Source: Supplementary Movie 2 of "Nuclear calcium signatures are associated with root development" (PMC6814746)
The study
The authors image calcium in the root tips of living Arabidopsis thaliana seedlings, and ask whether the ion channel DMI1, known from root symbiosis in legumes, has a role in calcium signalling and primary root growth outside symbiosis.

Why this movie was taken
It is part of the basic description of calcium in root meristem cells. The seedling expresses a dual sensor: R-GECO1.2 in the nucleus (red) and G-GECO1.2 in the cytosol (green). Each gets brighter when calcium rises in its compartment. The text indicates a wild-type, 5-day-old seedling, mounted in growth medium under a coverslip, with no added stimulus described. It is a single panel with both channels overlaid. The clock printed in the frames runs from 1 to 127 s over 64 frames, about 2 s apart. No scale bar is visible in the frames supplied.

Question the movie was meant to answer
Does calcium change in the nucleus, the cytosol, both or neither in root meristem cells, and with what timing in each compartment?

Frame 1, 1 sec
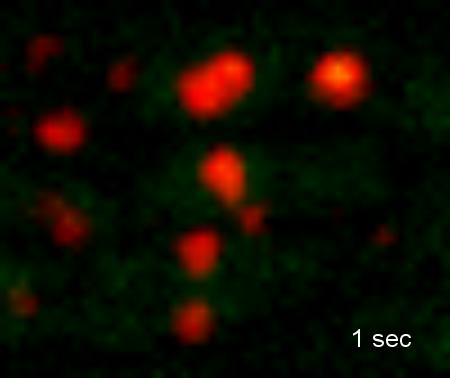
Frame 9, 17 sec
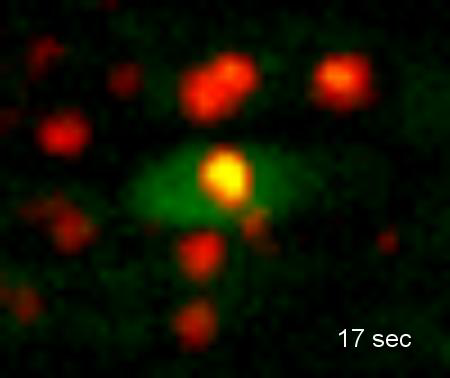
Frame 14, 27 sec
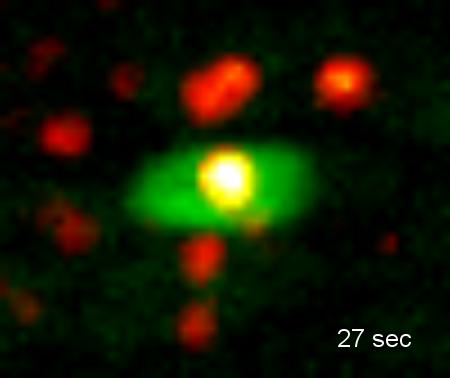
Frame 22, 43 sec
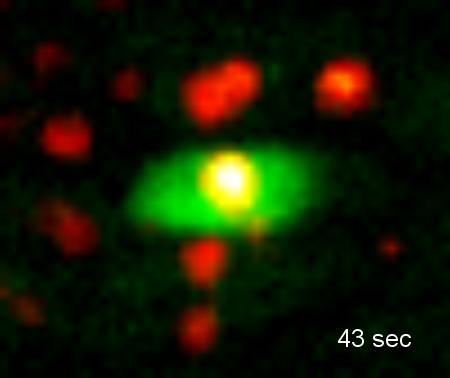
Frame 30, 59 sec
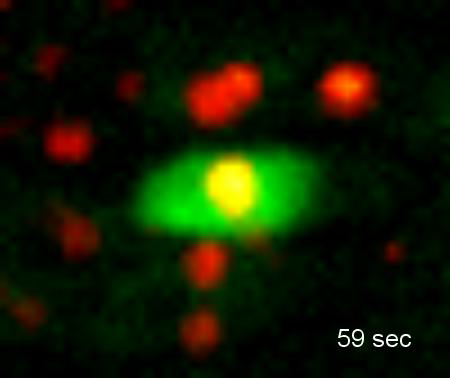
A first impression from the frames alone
The cytosolic rise starts on one side of the nucleus and takes many seconds to fill the other side. Seen: G-GECO1.2 first brightens on one side of a roughly central nucleus (7 to 11 s). At 15 to 17 s that side is clearly raised while the far side is still faint. The far side extends at 19 to 21 s and fills to its end only at 25 to 27 s. Established: free diffusion of a small ion or a mobile sensor across one small cell would even out in a few seconds or less, although calcium buffering slows this. Inference: calcium entry or release probably begins in one polar domain of the plasma membrane, ER or nuclear envelope. It then advances as a slow relayed or buffered front that may have to pass the nucleus. The earlier notes mention the side of onset but not this end-to-end delay, which could locate the source.

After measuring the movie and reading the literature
Cytosolic calcium first rises on one side
In the one spontaneously spiking root cell shown, the first small rise of calcium outside the nucleus leads on one side by about one 2-second frame, while the later, larger rise is almost cell-wide, so no slow front crossing the whole cell is needed.

Does calcium fill the cytosol of a spiking root cell slowly from one end? This movie holds one event in one cell, and the other movie shows only nuclei, so nothing here can be generalised. In this event the one-sided start is there; the slow end-to-end front is not.

I corrected drift, masked the saturated nucleus and normalised green light at each place to its plateau. At 15 s the left end is at 0.40 and the far right end at 0.06-0.13. One frame later the right reaches 0.22-0.26. This difference jumps by 0.163 in one frame, against a plateau sd of 0.038, and left leads in 7 of 7 strips across the cell. Codec freezing, clipping and repeated frames do not explain it, and resting nuclei show no field-wide jump, although a local depth effect is not excluded.

The rise has two steps. The first is one-sided, with midpoints at 13.6 and 15.3 s. The second, larger step is nearly synchronous, at 24.3 and 24.8 s. So the right end fills at 25-27 s because the whole cell does. Half-rise differs by 1.2 s, interpolated; the 5.5 s gap at 20% reflects the shallow early rise. From frame 9 on, the right is equally bright at equal left brightness in rise and fall, so much apparent spreading is a dim edge crossing visibility.

Diffusion from the left does not explain everything with one value. D of 10-20 um2/s fits the first step, but the second needs about 100 or more. I therefore withdraw the claim that one ordinary diffusion value suffices. Likely, though inferred, the first step spreads from one side by buffered diffusion and the second is distributed. Free calcium is quoted near 220 um2/s before buffering, in work on neurons.

Where calcium comes from is untested. The nuclear signal jumps in the same frame as the left cytosol, so an uneven nuclear-envelope leak is as plausible as a polar plasma-membrane source. The root-tip end is unknown.

The paper states that calcium rises first in the nucleus and then extends to the cytosol. Fig. 2a appears to picture this event, left side first, without comment, and Fig. 2b shows a small green shoulder. The nearest paper opened reports ordered spread from around the nucleus toward the tip of Medicago root hairs. What remains is a two-step pattern in a single cell: a modest lead.

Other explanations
1. Thickness, display or focus difference with no true lag (about 20%). For: right/left brightness is level-dependent and matches in rise and fall from frame 9; the fall cannot test frames 2-7. Against: frame 8 breaks the relation, and resting nuclei show no field-wide jump then. A local depth effect in this cell stays possible.
2. One slow front crossing the cell over many seconds (about 5%). For: 5.5 s gap at 20%, and low D fits the first step. Against: half-rise gap 1.2 s, step-2 gap 0.5 s; low D fails in step 2; the flanks of the nucleus are not delayed (13.6, 13.8 s).
3. Stable polar source in plasma membrane, ER or nuclear envelope (about 15%). For: left-first first step. Untested: repeatability, membrane, orientation. The nuclear signal jumps in the same frame 8, so uneven nuclear-envelope leak fits too.

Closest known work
Nearest, PMC5835324 (passages opened): same dual-sensor family. In Medicago root hairs most spikes (65%) start in the nucleus, rise around it, then propagate toward the hair tip. Same: nucleus first, ordered spread through cytosol. Differs: treated root hairs, 0.25 s frames. Left as new: the one-sided small first step and near-synchronous second step in one unstimulated Arabidopsis meristem cell.
PMC10112680 (passages opened): same sensor in meristem, no cytosolic side order in passages read.
PMC3797704 (passages opened): root light-sheet calcium; delays between nuclei.
PMC4335178 (passages opened): neurons; free calcium about 220 um2/s, slowed by buffers.
PMC4957432 (abstract only): perinuclear calcium model.

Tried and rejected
Repeated frames, codec freezing and zero clipping as causes: rejected. Drift: corrected. Delay by passing the nucleus: not seen.
Against my reading: my first version said one diffusion value (40-100 um2/s) explains the lag. It matches only half-rise; it overpredicts the right at frame 8 (0.22-0.29 against 0.13 observed), and per-phase fits disagree. Withdrawn. A quadratic fall-derived curve leaves positive right-side residuals in the plateau (up to 12.6 against sd 2.9), so that test is rough. The fall could not be matched below left level 63. A small left-right difference (0.07-0.14) is already present in frames 2-7 but depends on the single baseline frame. Masked-nucleus margin bins carry red-table bleed and were not used for the main claim.

